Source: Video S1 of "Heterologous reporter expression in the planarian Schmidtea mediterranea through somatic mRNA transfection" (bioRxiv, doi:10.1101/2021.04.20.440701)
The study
The authors deliver synthetic mRNA encoding a luminescent reporter into cells and whole animals of the planarian flatworm Schmidtea mediterranea (asexual strain). They use luminescence rather than fluorescence because planarian tissue is strongly autofluorescent.

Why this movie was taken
It follows individual cells in culture from the moment of mRNA addition. Cells of all types, dissociated from whole animals, sit on concanavalin A-coated glass. mRNA for nanoluciferase (RPL15-sNluc2: planarian codon-adapted, flanked by UTRs of the RPL15 gene), complexed with the reagent Viromer, and the substrate fluorofurimazine were added together at time 0, and imaging began immediately. Single greyscale panel, no excitation light: the signal is light made when nanoluciferase acts on its substrate. Custom luminescence microscope, 20× air objective, EMCCD camera, room temperature, 30 s exposures acquired at 1 frame per min. The printed clock runs from 00:00 to 11:44 hr; the file may contain repeated frames, so use the clock for timing. Scale bar 200 µm.

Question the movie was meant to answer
Does luminescence from individual cells change over time after the mRNA complexes are added, and if so, when and how?

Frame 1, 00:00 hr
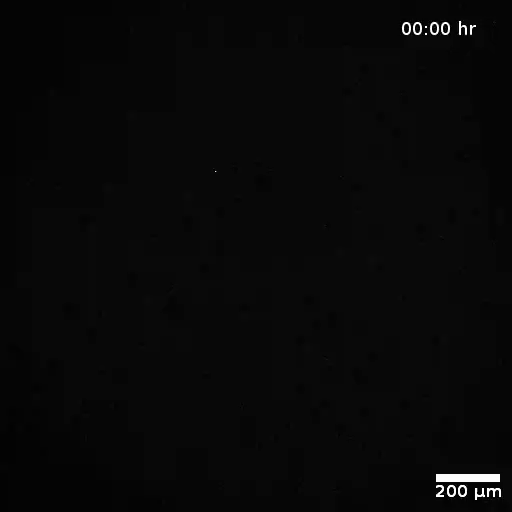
The system is a mixed population of planarian cells, stem cells (neoblasts) alongside differentiated types, separated from their tissue and held on glass by concanavalin A, a lectin that binds surface sugars. For any of them to glow, a chain of steps must work. The cell has to take up the Viromer-mRNA complexes, probably by endocytosis, and some mRNA must escape the endosome intact into the cytosol. Entry into the nucleus is not needed. Ribosomes must then translate it, and the folded nanoluciferase must meet fluorofurimazine and oxygen. The enzyme needs no ATP, so light reports accumulated active enzyme, limited also by substrate supply and, later, by loss of mRNA or protein. The experiment asks whether and when individual cells complete this chain, and whether they do so in step.

At the moment of addition no cell is recognisably luminescent, as expected if substrate is present but the enzyme has not yet been made. The one sharp point is far smaller than a typical planarian cell, so it is more likely a detector event than early expression. Faint dark patches may be cells or clumps against weak background light, but unlit cells cannot be reliably counted or typed here. This dark field is the baseline for later signal.

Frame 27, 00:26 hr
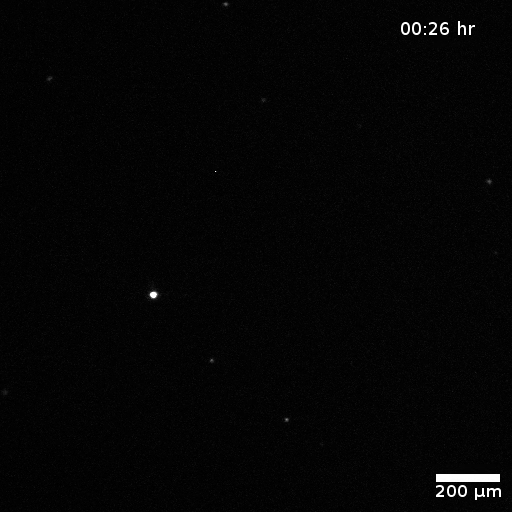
Within 26 minutes, a few planarian cells have probably begun translating the delivered mRNA and accumulating active nanoluciferase. The first is detectable by about 00:06 to 00:08, climbs steeply to saturation by 00:14, and keeps gaining. About seven faint, cell-sized sources follow from 00:10 onward, far apart. Nanoluciferase is small and needs no slow chromophore maturation, so early light is plausible, but six to eight minutes is very short for endocytosis, endosomal escape and translation. The first cell may therefore have taken up mRNA directly through a membrane damaged during dissociation, although a large, fast delivery is also possible. Its display is saturated, so neither its enzyme content nor its true size can be read, and its cell type is unknown. The faintest sources could partly be enzyme-independent oxidation of the substrate, and continued brightening would favour translation.

The cells are therefore not responding equally. The tiny point stays exactly in place, supporting a detector defect, while the earlier dark patches have not persisted and were probably compression artefacts rather than cells.

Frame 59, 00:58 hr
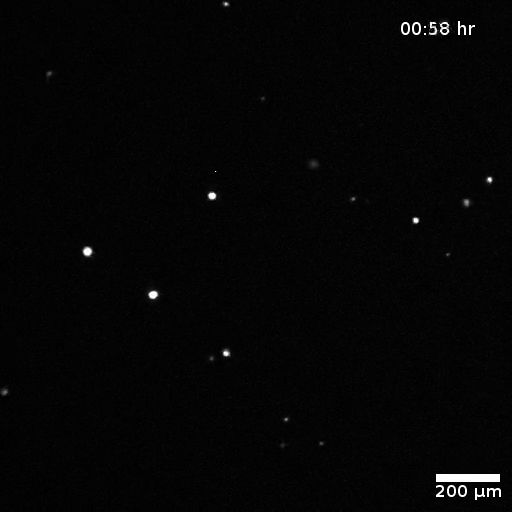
Individual cells are switching on one after another, each following its own clock although all met the mRNA at the same moment. About 18 sources now glow, and at least three are saturated. One cell is barely detectable at 00:36 and climbs in place to saturation over about 15 to 20 minutes, as expected if ribosomes keep adding stable enzyme. Another goes from undetectable at 00:42 to intense by 00:48. Such a steep onset probably reflects a burst of mRNA escaping endosomes, though a glowing cell settling into focus could look the same.

Two of the earlier faint cells, near the upper and right-hand edges, have brightened clearly, which supports translation there. Several others have stayed dim, so low mRNA dose, weak translation or enzyme-independent substrate oxidation all remain possible for them. The first bright cell stays saturated, so further accumulation or a plateau cannot be distinguished. Light remains confined to discrete sources, with no sign of substantial enzyme release into the medium.

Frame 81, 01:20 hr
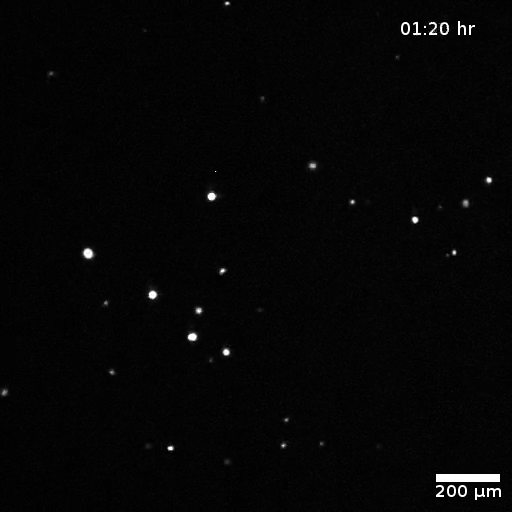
More planarian cells are crossing into detectable translation, taking the count from about 18 to roughly 30, with no clear fading. Productive delivery is therefore still happening more than an hour after addition, probably because complexes keep settling onto cells and leave endosomes at different times.

Two neighbouring cells in the lower left-centre separate onset from rate. Both are barely detectable at 01:02, but one is near saturation by 01:08 while the other climbs gradually and is still only moderately bright at 01:20. The cytosolic mRNA dose or translation capacity probably differs between them. Two more cells appear around 01:12 and are bright within eight minutes, so the substrate is not yet exhausted.

The diffuse cell above centre becomes brighter and more compact, so settling into focus may explain part of its gain. Several dim cells barely change, including one beside a bright cell. This fits a small mRNA dose, but background substrate oxidation remains possible.

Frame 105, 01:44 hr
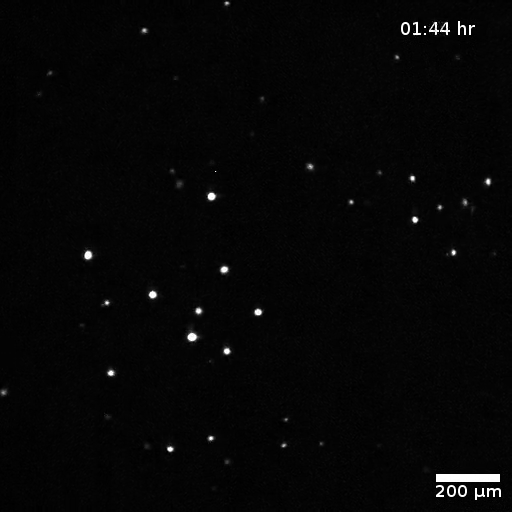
Recruitment continues well into the second hour, and detectable sources rise from about 30 to roughly 45, many still faint. Productive delivery therefore remains staggered, probably because endosomes release mRNA at different times, although low enzyme levels could also take longer to become detectable.

The cells again differ in rate. One right of the central group goes from barely visible at 01:20 to near saturation by about 01:36, while one to the lower left climbs more gradually. A right-hand cell is only faint at 01:40 yet bright at 01:44. That jump fits a large mRNA release, but settling into focus could contribute.

A cell near the upper left is only just detectable at 01:20 and bright by about 01:28, so it is a fresh, steep starter. The cells that have been dim for longer behave differently: those toward the upper left, near the top and along the bottom mostly stay flat or lose a little, so low mRNA dose, weak translation or background substrate oxidation all remain possible for them. The faint neighbour of a bright central cell loses about half its light, possibly through enzyme loss or defocus, but no general decline is visible. A few bright cells shift by less than a cell diameter, so attachment is probably not completely rigid.

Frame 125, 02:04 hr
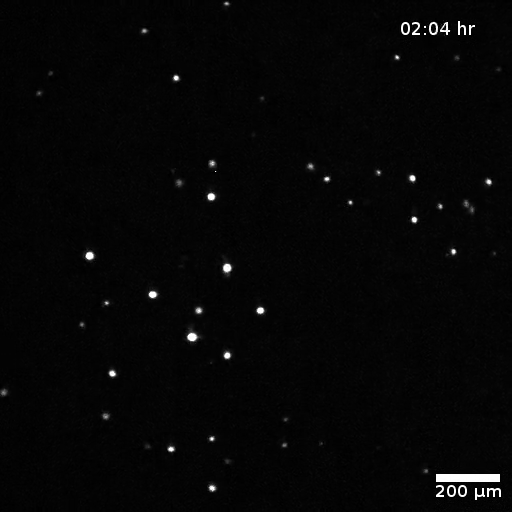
Staggered recruitment continues, but some cells are now losing light, so the glowing population is turning over rather than simply growing. One upper-left cell, barely detectable at 01:44, is bright by about 01:56, while another near the bottom centre rises more slowly and is bright by 02:04. A cell to the right of the upper centre first appears at 01:48 and climbs steadily in place, as expected if ribosomes add enzyme faster than it is lost.

Meanwhile several dim or moderate cells weaken, including the lower-centre trio and one of the pair left of the upper-centre bright cell, which nearly disappears after 01:56. Because other cells brighten simultaneously, field-wide substrate exhaustion is unlikely. Probable causes are mRNA or enzyme decay, or leakage from dying cells, with defocus possible for individual cells.

A bright cell below centre moves roughly one cell diameter while others shift in different directions, ruling out simple stage drift. Rolling, ciliary beating or active crawling could explain this.

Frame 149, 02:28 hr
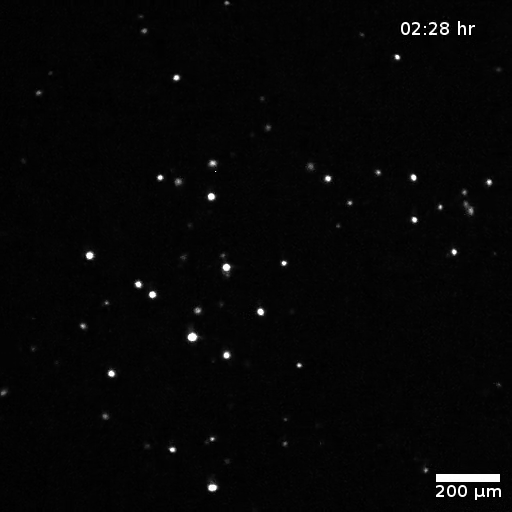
Planarian cells are still entering productive translation almost two and a half hours after mRNA addition, and late starters can rise as steeply as early ones. The new neighbour of the bright cell left of centre is faint at 02:20, strong at 02:24 and near saturation by 02:28. Another, left of the upper-centre group, goes from undetectable to bright within the last four minutes. Late release of a large mRNA dose into the cytosol would explain both, although a glowing cell drifting into focus could explain the second. These rises show that substrate is still plentiful.

Two cells right of centre brighten in place over roughly 8 to 12 minutes. The upper one appears at 02:12 and changes little after 02:20, so its enzyme production and loss may already be near balance, though display saturation could hide further gain. Meanwhile a dim upper-right cell disappears and a diffuse one nearer the centre weakens, so loss remains cell-specific, probably through mRNA or enzyme decay, leakage or defocus. Most of the brightest cells stay lit, consistent with persistent enzyme.

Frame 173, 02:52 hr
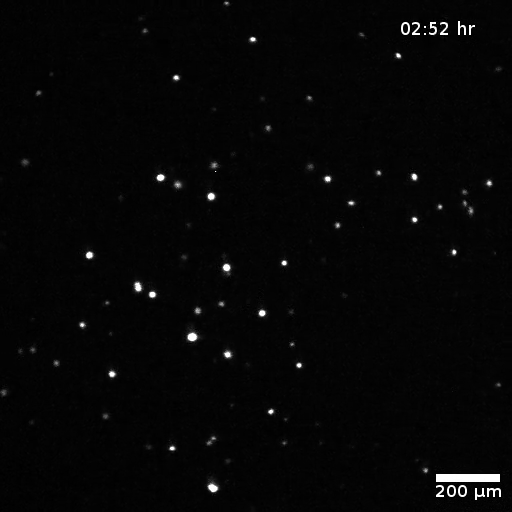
Staggered onset continues close to three hours after mRNA addition, so the cells still hold, or are still taking up, mRNA that has not yet been translated. A cell near the top is undetectable at 02:36, faint at 02:40 and bright by 02:44, and another in the lower centre rises over nearly the same minutes. Both then change much less, as if a burst of cytosolic mRNA drove rapid synthesis before enzyme gain and loss approached balance, although display saturation could hide further gain.

Other cells build enzyme slowly: the one right of centre, dim at 02:28, gains light in place over about 20 minutes, probably from less mRNA or weaker translation. The sudden late starter left of the upper-centre group brightens further without moving, which favours translation over drift into focus.

Meanwhile the diffuse cell above centre fades steadily, so loss remains cell-specific. One bright cell of the left-hand pair shifts, then looks double at 02:52. A newly lit neighbour or movement during the exposure could explain this; division is not shown.

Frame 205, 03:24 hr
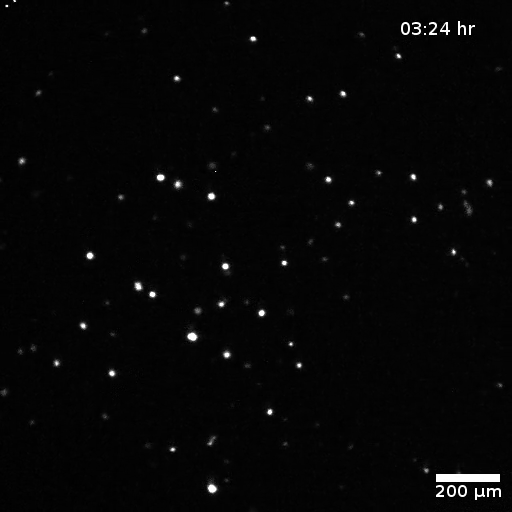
More than three hours after mRNA addition, fully silent cells can still switch on abruptly. One near the top, right of centre, is undetectable until about 03:04, faint at 03:08 and bright by 03:12, then holds its light. Such a late, steep rise probably means a large mRNA dose has just reached the ribosomes, though settling into focus is possible. Its nearest left-hand neighbour gains enzyme gradually in place over the whole interval, as does the dimmer companion of the bright cell left of the upper-centre cell. Several faint sources also appear around the centre, so recruitment continues mainly at low expression.

The diffuse cell directly above the bright upper-centre cell and another to its upper right both weaken while others brighten, again indicating local loss or defocus. The left-hand doublet changes shape repeatedly without separating, which fits adjoining or moving cells rather than division. The right-hand cluster blurs into a streak, probably through movement during exposure; released enzyme spreading locally is less likely.

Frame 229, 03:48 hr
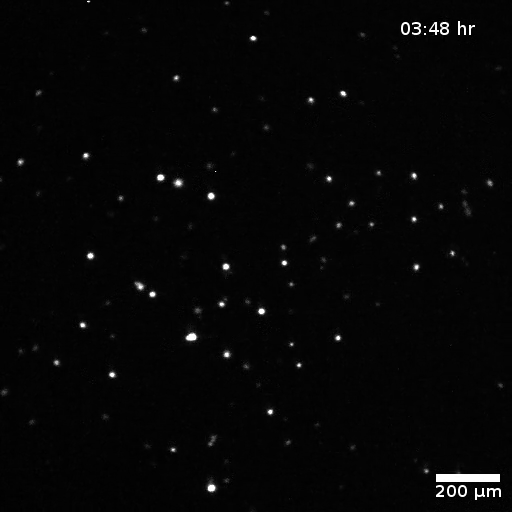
One established expressing cell near the upper right probably lysed. It was bright through 03:42, became a shrunken spot inside a diffuse haze about 300 µm across at 03:44, and by 03:48 only a trace was left. Freely diffusing nanoluciferase could spread that far during one exposure and then dilute below detection, so a ruptured membrane fits. Summed over its area, the haze holds roughly eight times the light of the intact cell, far too much for that cell simply lifting out of focus. The freed enzyme probably met more substrate in the medium than it had inside the cell. This is the first clear sign of enzyme release, and a route to abrupt signal loss distinct from gradual mRNA or protein decay.

Meanwhile, other cells still begin translating. One right of centre is faint at 03:36 and bright by 03:44. A lower one appears by 03:44, and an upper-left one goes from faint at 03:40 to bright by 03:48, though settling into focus could contribute. The brightest central cell becomes elongated, perhaps because it moved or an adjoining cell lit up. The right-hand streak persists and separates into several sources, so clustered dim cells now explain it better than motion blur.

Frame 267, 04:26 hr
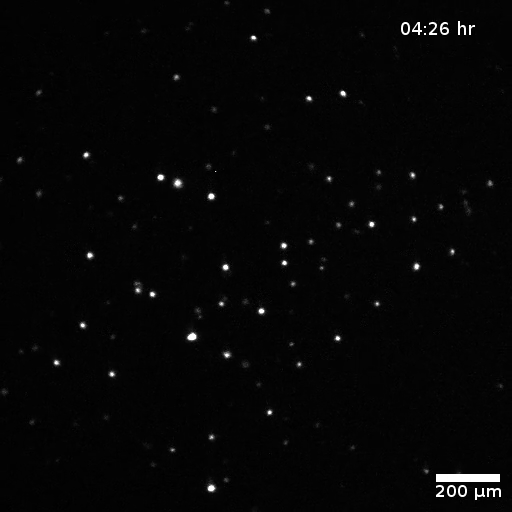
The balance between enzyme gain and loss has tipped toward loss. The cells' combined light now falls for the first time over an interval, by somewhat under a tenth, and although the brightest cells are still clipped, nearly half of all lit cells lose a quarter or more of their light. Few planarian cells go from silent to bright, and the clearest gains come from cells that were already dim. One right of centre rises from dim to bright within about 12 minutes and then changes little on the display, probably after a further release of mRNA into its cytosol. The upper cell of the central pair stays moderate until about 04:20 and is bright by 04:26, while one to the lower right of centre gains light slowly over the whole interval.

Many moderate cells, including those right of centre and in the lower centre, weaken in place without any haze. This fits a gradual loss of active enzyme, of substrate, or both, better than lysis, and the simultaneous risers show substrate is not exhausted. Many of the brightest cells remain saturated, which would hide modest losses.

The left-hand doublet now resolves into one bright source and dimmer neighbours, supporting adjoining, shifting cells.

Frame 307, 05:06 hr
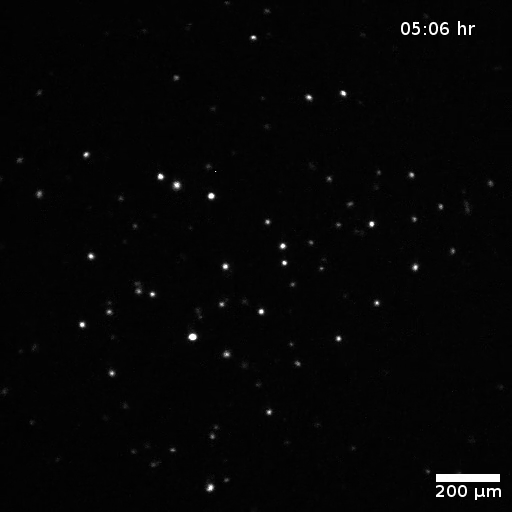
Loss now affects most planarian cells, though productive delivery has not stopped five hours after mRNA addition. A well-lit cell at the lower left is already weakening at 04:32, has lost about half its light by 04:40 and is gone by about 05:00, without the haze of the earlier probable lysis. Ordinary mRNA decay and enzyme turnover would probably act more slowly, so gradual leakage through a failing membrane, or detachment out of focus, is likelier.

Elsewhere, a cell above the central pair, barely detectable at 04:26, rises in place to bright by about 04:46 and then changes little, consistent with late mRNA release. One of two faint neighbours to the left of centre gains enzyme more slowly from about 04:40, and a few dim sources appear near the bottom.

These are exceptions. About half of the lit cells lose a quarter or more of their light in these 40 minutes, and even the brightest typically lose about a fifth. mRNA and enzyme loss overtaking synthesis would explain this, and falling substrate is possible, but the new risers argue against exhaustion.

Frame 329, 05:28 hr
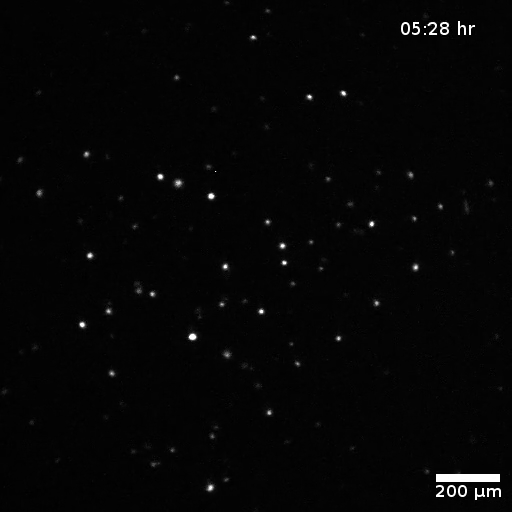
The expressing cells are now steadily losing light, with little new gain to offset it. No cell goes from silent to bright in these 22 minutes, and only a few very faint sources appear, mainly on the left and near the right edge. Large releases of mRNA into the cytosol have therefore probably become rare. Even the central pair and most of the brightest cells lose roughly 5 to 15% of their light, and moderate cells, including one toward the right, lose rather more, as expected if mRNA decay, enzyme turnover or falling substrate outpace synthesis. Without new steep risers, gradual substrate decline is harder to exclude than before. A bright lower-left cell still gains about a tenth, so usable substrate remains.

Two cells behave differently. The right-hand member of the upper-left pair and a cell below centre become dimmer and more diffuse, while their neighbours stay sharp. Lifting off the glass is probably the cause, though swelling or early leakage is possible, and neither shows a lysis-like haze. A bright source at 05:20 lasts one frame, so it is probably a detector event, not a burst of expression.

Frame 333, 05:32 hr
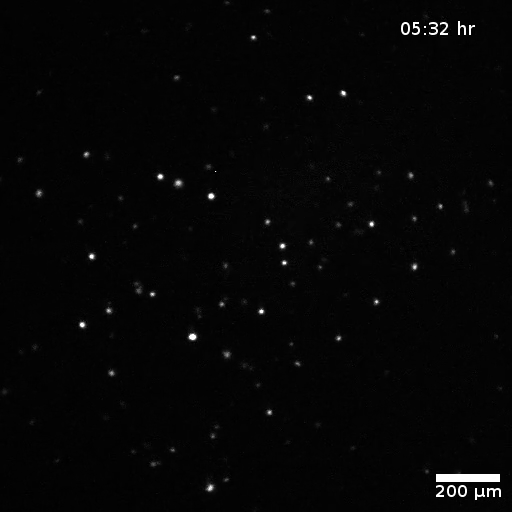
Another planarian cell probably ruptured and released its nanoluciferase. The cell just left of the central pair is bright at 05:28. By 05:30 it has dimmed inside a haze roughly 500 µm across, most intense over the cell itself, and by 05:32 only a weak spot remains while the haze has thinned about fivefold. Its centre has moved almost 300 µm toward the upper right in two minutes. A small soluble enzyme can diffuse over such distances, but a shift of the whole cloud means that flow of the medium carried it as well. Loss of focus would not produce a displaced cloud. The residual spot may be enzyme retained inside a leaky cell body.

The haze sums to more than ten times the light of the cell before it dimmed, as the 03:44 haze also outshone its cell. No single cell in the field is that bright. Released enzyme therefore meets usable substrate in the medium, arguing against its exhaustion there, and probably more of it than was available inside the cell. That would make intracellular substrate a limit on the glow, so light from intact cells may understate their enzyme. Nearby cells keep their light, so the failure is confined to one cell. Elsewhere little changes, and no cell newly switches on.

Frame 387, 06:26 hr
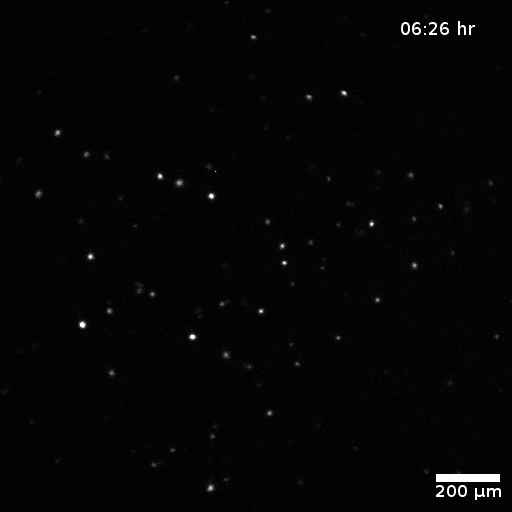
Loss now clearly exceeds enzyme gain across most of the glowing population. Cells all over the field dim gradually in place, and even the brightest cell below centre looks smaller, as expected when a saturated source weakens. mRNA decay with enzyme turnover could explain this, but so many unrelated cells declining together makes a shared cause, such as falling substrate, more plausible than before. The movie cannot separate the two.

Productive delivery has nevertheless not ended. A silent cell at the upper left is faint at 05:50, bright by 06:00, then stays nearly steady. Late release of mRNA from endosomes probably drives this, though settling into focus is possible. Its rise means usable substrate remains. A dim cell at the right edge and the faint neighbour of the upper-left cell also gain slightly.

The remnant of the cell that probably ruptured fades to near nothing by about 06:00, consistent with residual enzyme leaking from a dead cell body. No further haze appears.

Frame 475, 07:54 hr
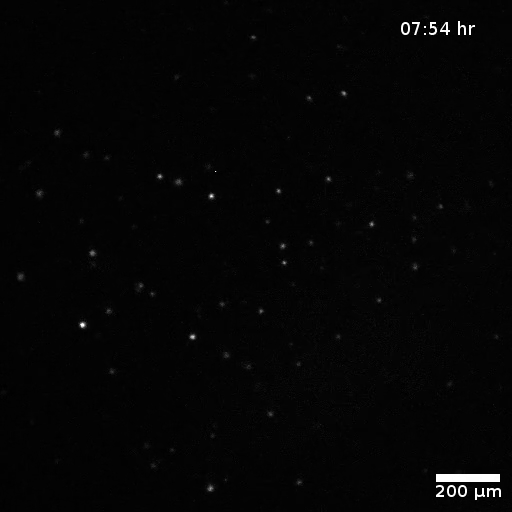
Shared, slow loss still dominates, but near the end of this interval nanoluciferase escapes from a third site. At 07:50 the bright bottom cell flares inside a haze about 300 µm across; by 07:52 the haze has swept toward the upper right over some 700 to 800 µm, and at 07:54 it is nearly gone. It holds at least 15 times the light the cell gave before, so the escaping enzyme probably met more substrate in the medium than it had inside. The cell survives as a lit spot, slightly brighter than before. A wound that let enzyme leak out and substrate in would explain both, although an unlit neighbour bursting beside it is possible.

Most other planarian cells halve their light in place over these 88 minutes without a haze. Even long-saturated cells, such as the one below and left of centre, have dropped. Early and late starters fade at similar rates, halving in roughly 80 minutes, which favours a shared cause such as limited substrate. In plant cells nanoluciferase was estimated to last far longer, with a half-life near 57 hours [PMC6613265], so its loss alone is unlikely, though decay in these cells is not measured.

A few cells go against the trend. One above the central pair rises from about 06:56 to near its peak by 07:10, then weakens. One near the left edge emerges from about 06:40, and dim cells right of the upper centre and at the bottom gain light. Late mRNA release probably drives these rises, which stay well below the early peaks.

The bright left-hand cell shifts slightly and becomes more diffuse, so partial detachment may add to its dimming.

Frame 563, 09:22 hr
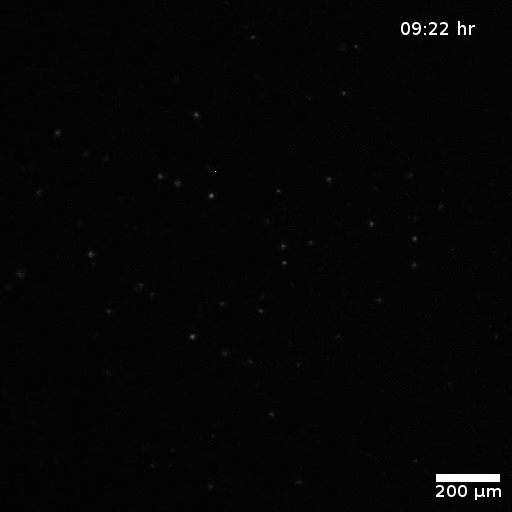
A second strongly expressing planarian cell in quick succession empties its nanoluciferase, while the rest of the field keeps fading. The intense lower-left cell is fully lit at 08:00; at 08:02 only about a seventh of its light is left inside a small halo roughly 150 µm across, and by 08:04 it is gone. At 08:12 a much larger haze, about 500 µm wide, appears at the same place and drifts toward the upper right until about 08:16, holding some eight times the light the cell had. The cell probably failed in two steps: a first leak or detachment, then rupture of a body that still held much enzyme but no longer showed as a spot. A second, unlit cell bursting there is possible. The bottom cell that leaked just before this interval now loses light faster than its neighbours, halving by about 08:15, as expected from a damaged membrane.

Single cells can still begin accumulating enzyme about nine hours after mRNA addition. A silent cell above the upper-left pair is undetectable at 08:52, clear by 09:08 and still lit at 09:22. Right of centre, a dim cell brightens in place from about 08:30 and then roughly holds. Both probably reflect late mRNA release, though settling into focus could explain the first. Some intact mRNA, translation capacity and usable substrate therefore probably remain, but these cells reach only modest brightness.

Elsewhere even the strongest long-lived cells fade steadily without haze. Two isolated sharp flashes at 08:08 are probably detector events.

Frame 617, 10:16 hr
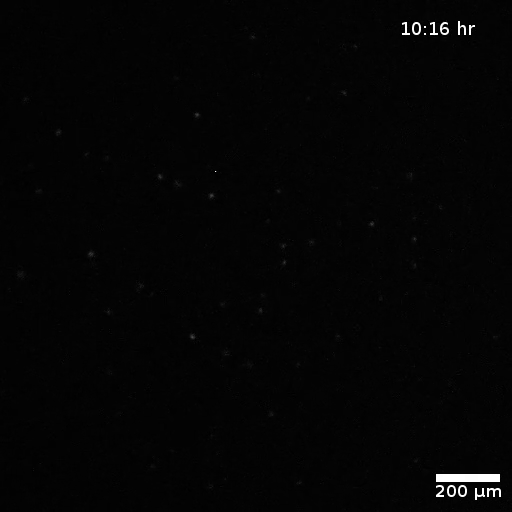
Slow, shared loss of luminescence continues about ten hours after mRNA addition. Most planarian cells dim in place, including the strongest long-lived ones, which suits enzyme and mRNA loss with declining or limiting substrate. Cells that were already faint, such as those near the upper right and along the bottom, approach the detection limit, so some that seem lost may still hold active enzyme.

Enzyme also escapes from another site. At 09:36 a haze about 300 µm across appears around the lit cell to the lower left of the central pair and is almost gone by 09:38, displaced toward the upper right. It outshines that cell more than twentyfold, yet the cell is not emptied: it becomes about a third brighter and stays so for several minutes. A partial leak that also admits substrate would fit, and so would an unlit, enzyme-filled neighbour bursting.

One cell right of the upper centre fails without haze: it is clear at 09:22 and absent by 09:24, while its neighbours barely change. Turnover or substrate decline would not single out one cell. A rupture should have left a visible cloud at one of these closely spaced times, so detachment is likelier, though a very brief haze could be missed.

A faint source emerges near the upper-left edge by about 10:00, probably late translation at low dose, though drift into focus is possible.

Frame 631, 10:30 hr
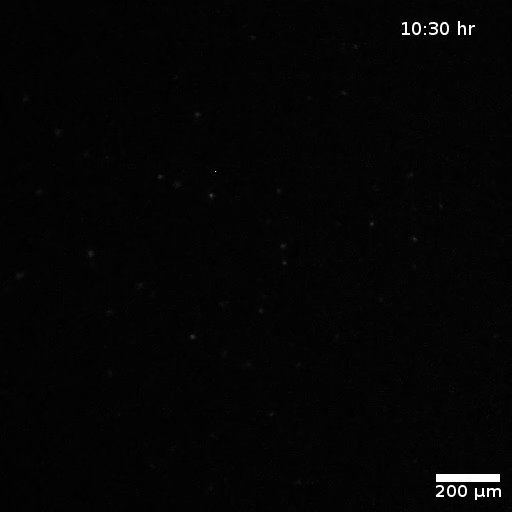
Most planarian cells are still slowly losing luminescence in place, but the glow is dim rather than gone. Roughly 40 cell-sized sources remain detectable, many barely above background, so active nanoluciferase and some usable substrate persist in cells that look almost dark. This supports the earlier caution that faint cells should not be counted as having lost their enzyme.

One cell departs from the shared decline. The dim cell just right of the central pair holds its light until 10:18 and is undetectable by 10:22, while both members of the pair change little. Slow turnover or falling substrate should have dimmed them together. No haze is seen at any step, and the earlier hazes far outshone the cells at their centres, so detachment or slow leakage is likelier than rupture, although a cell this faint needs only a modest loss to disappear.

The late source near the upper-left edge persists, which suits a real cell with low expression. No silent cell clearly switches on.

